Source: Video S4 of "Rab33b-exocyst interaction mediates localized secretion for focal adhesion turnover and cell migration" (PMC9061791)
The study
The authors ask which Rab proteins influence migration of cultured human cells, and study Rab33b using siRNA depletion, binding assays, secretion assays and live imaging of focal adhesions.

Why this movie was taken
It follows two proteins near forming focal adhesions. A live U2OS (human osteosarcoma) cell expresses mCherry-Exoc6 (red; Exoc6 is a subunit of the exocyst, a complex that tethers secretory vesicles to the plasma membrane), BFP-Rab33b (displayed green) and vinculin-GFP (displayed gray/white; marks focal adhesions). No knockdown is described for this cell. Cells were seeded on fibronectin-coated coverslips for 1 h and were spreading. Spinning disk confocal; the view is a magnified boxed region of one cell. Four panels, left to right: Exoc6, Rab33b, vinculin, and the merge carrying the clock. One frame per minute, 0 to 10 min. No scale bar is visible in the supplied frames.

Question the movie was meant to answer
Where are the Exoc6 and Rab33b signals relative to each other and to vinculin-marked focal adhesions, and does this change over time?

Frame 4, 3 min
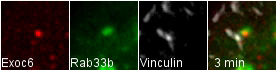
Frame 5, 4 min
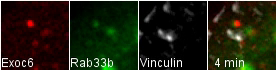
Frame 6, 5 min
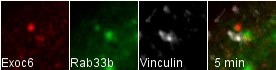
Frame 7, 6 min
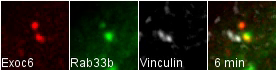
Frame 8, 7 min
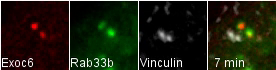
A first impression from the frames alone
Exoc6 may light up repeatedly at one fixed site beside the adhesion while Rab33b moves in and out. Seen: from 8 to 10 min the Exoc6 spot by the plaque stays almost in place while its strength goes weak, strong, weak. Over the same frames the larger Rab33b patch lies off to the inner side at 8-9 min, then moves back over the spot at 10 min. The Exoc6 signals at 3, 5 and 6 min lie close to the same place. Inference: the reused element may be a plasma-membrane docking site tied to the adhesion, with Rab33b membrane visiting it. This differs from the summary's reading that exocyst loads onto and leaves a long-lived Rab33b membrane, and it explains why offsets change while Exoc6 does not move. Successive carriers or an intracellular site would look alike here.

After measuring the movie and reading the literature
Exoc6 spot pauses beside adhesion; cause undecided
Beside one cell adhesion, an Exoc6 spot stays almost still for three frames (8 to 10 minutes) while a neighbouring Rab33b-marked membrane lies apart and then overlaps it again, but the movie cannot tell a reused docking site from a membrane that merely lingers.

The claim that Exoc6 marks a reused docking site needs membrane location, fusion, identity between frames and repetition. None can be tested here: there is one cell, one adhesion and one frame per minute, and the three other movies lack Exoc6. What follows concerns one spot.

Seen: in three of three frames from 8 to 10 min, the Exoc6 spot stays within about one pixel (roughly 0.1 um, estimated from Fig 8A). The larger Rab33b patch lies 4.5 and 5.7 pixels off, then 1.7. At 9 min only 17% of the Rab33b peak lies under Exoc6; at 10 min 86%. The spot is 15-32 SD above noise.

Less secure is recurrence from 3 min. Exoc6 at 3, 5, 6 and 7 min lies 2.1-3.1 pixels from the later site: none of four within one pixel. At 4 min only weak spots lie elsewhere. Exoc6 steps 4.3 pixels from 6 to 7 min, so it does move.

Does Exoc6 ride Rab33b instead? From 6 to 7 min both move alike, but that is one of five steps and no better than chance (p=0.20); I withdraw my earlier statement that they travel together. A constant offset fits 5-7 min better, a fixed position fits 8-10 min and the whole of 5-10 min better. Random-walk tests give 10-14% with all steps and 3-9% when the tested steps are left out. Chosen after the fact, this window cannot be decided by such tests.

The brightness cycle is also ambiguous: the spot is double-lobed at 8 min, and Exoc6 falls across the field at 10 min. The upper Exoc6 spot, away from the plaque's inward end, pauses as well. The plaque fragments at 9-10 min without moving the spot, so a tie to the adhesion is untested.

My guess, inferred, is an Exoc6 membrane lingering beside and separating from a Rab33b compartment. A subdomain of that compartment, channel delay, or a docking site remain open.

The source paper reports contact between Exoc6 and Rab33b vesicles at adhesions; Fig 8A shows 0-3 and 7 min only. The nearest opened work describes RAB6 secretion hotspots beside adhesions. Endogenous exocyst reportedly arrives with vesicles and stays 12-14 s, and tagging SEC15 was judged disruptive there. What is left is a single three-frame lead, worth fast TIRF but not a result.

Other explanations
1. Adhesion-tied docking site reused by successive carriers (the reader's), about 18%. For: 8-10 min fixity with Rab33b apart; fixed site fits 5-10 min better; hotspots beside adhesions are published (PMC6605799). Against: 0 of 4 earlier detections within 1 px; none near at 4 min; nulls range 3-14% and the window was chosen after seeing it; plaque breaks up at 9-10 min without the spot moving, so a tie to the adhesion is unshown; endogenous exocyst is reported to arrive with vesicles and stay 12-14 s.
2. Exoc6 as a subdomain of one larger, turning Rab33b compartment, about 20%. For: Rab33b FWHM about 7-8 px, 0.7-0.8 um; Exoc6 puncta abut Rab33b-Q92L rings in Suppl. Fig 3a (a mutant). Against: only 0.17 of Rab33b peak under Exoc6 at 9 min; no constant offset and no above-chance co-movement.
3. Channel delay, z-motion or focus, about 17%. For: field-wide Exoc6 drop at 10 min; no stated channel delay in the passages read. Against: two successive offset frames, steady Exoc6, good panel registration. Panel registration does not exclude acquisition delay.

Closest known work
Nearest opened: PMC6605799 (passages). RAB6 carriers exocytose at hotspots juxtaposed to focal adhesions; same idea of preferred sites. Differs: cargo and RAB6, secretion areas, not Exoc6 or Rab33b.
PMC6277416 (passages): endogenous subunits arrive with Rab11 vesicles 10-14 s before fusion, arguing against pre-assembled sites, though subcomplexes can bind membrane separately. SEC15 could not be tagged there and tagging was judged disruptive, a caution for mCherry-Exoc6.
PMC9061791 (source, opened): Exoc6 and Rab33b contact at FAs, no fixed site.
PMC6070338 (abstract only): Rab6 carriers and exocytosis at focal adhesions.
PMC4995097 (abstract only): KANK1/talin recruits cortical complexes to adhesions.
Left as new: only one unreplicated three-frame case of a near-still Exoc6 spot with Rab33b apart from it.

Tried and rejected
Withdrawn: my first reading that Exoc6 travels with Rab33b at 5-7 min. It rested on one step (6 to 7 min) of five and is not above chance.
Also withdrawn: my first use of the random walk as evidence against the site. Including the tested steps gives 10-14%, which favours chance; excluding them gives 3-9%, which favours the site. Steps are few and hand-linked, and the window is post hoc, so neither decides.
Uniform-ring test (0 of 1000) rejected because it ignores continuity.
Misregistration and drift: panels match; the plaque centroid moves about 2 px to 8 min while peripheral adhesions slide about 3 px, so rigid drift correction is ambiguous. Bleaching: Exoc6 brightest at 6 min, not monotonic. Saturation: some pixels reach 255, but the 9 min Exoc6 peak is 246. Tracking a Rab33b vesicle in mmc2 failed because of burned-in arrows and is not used.

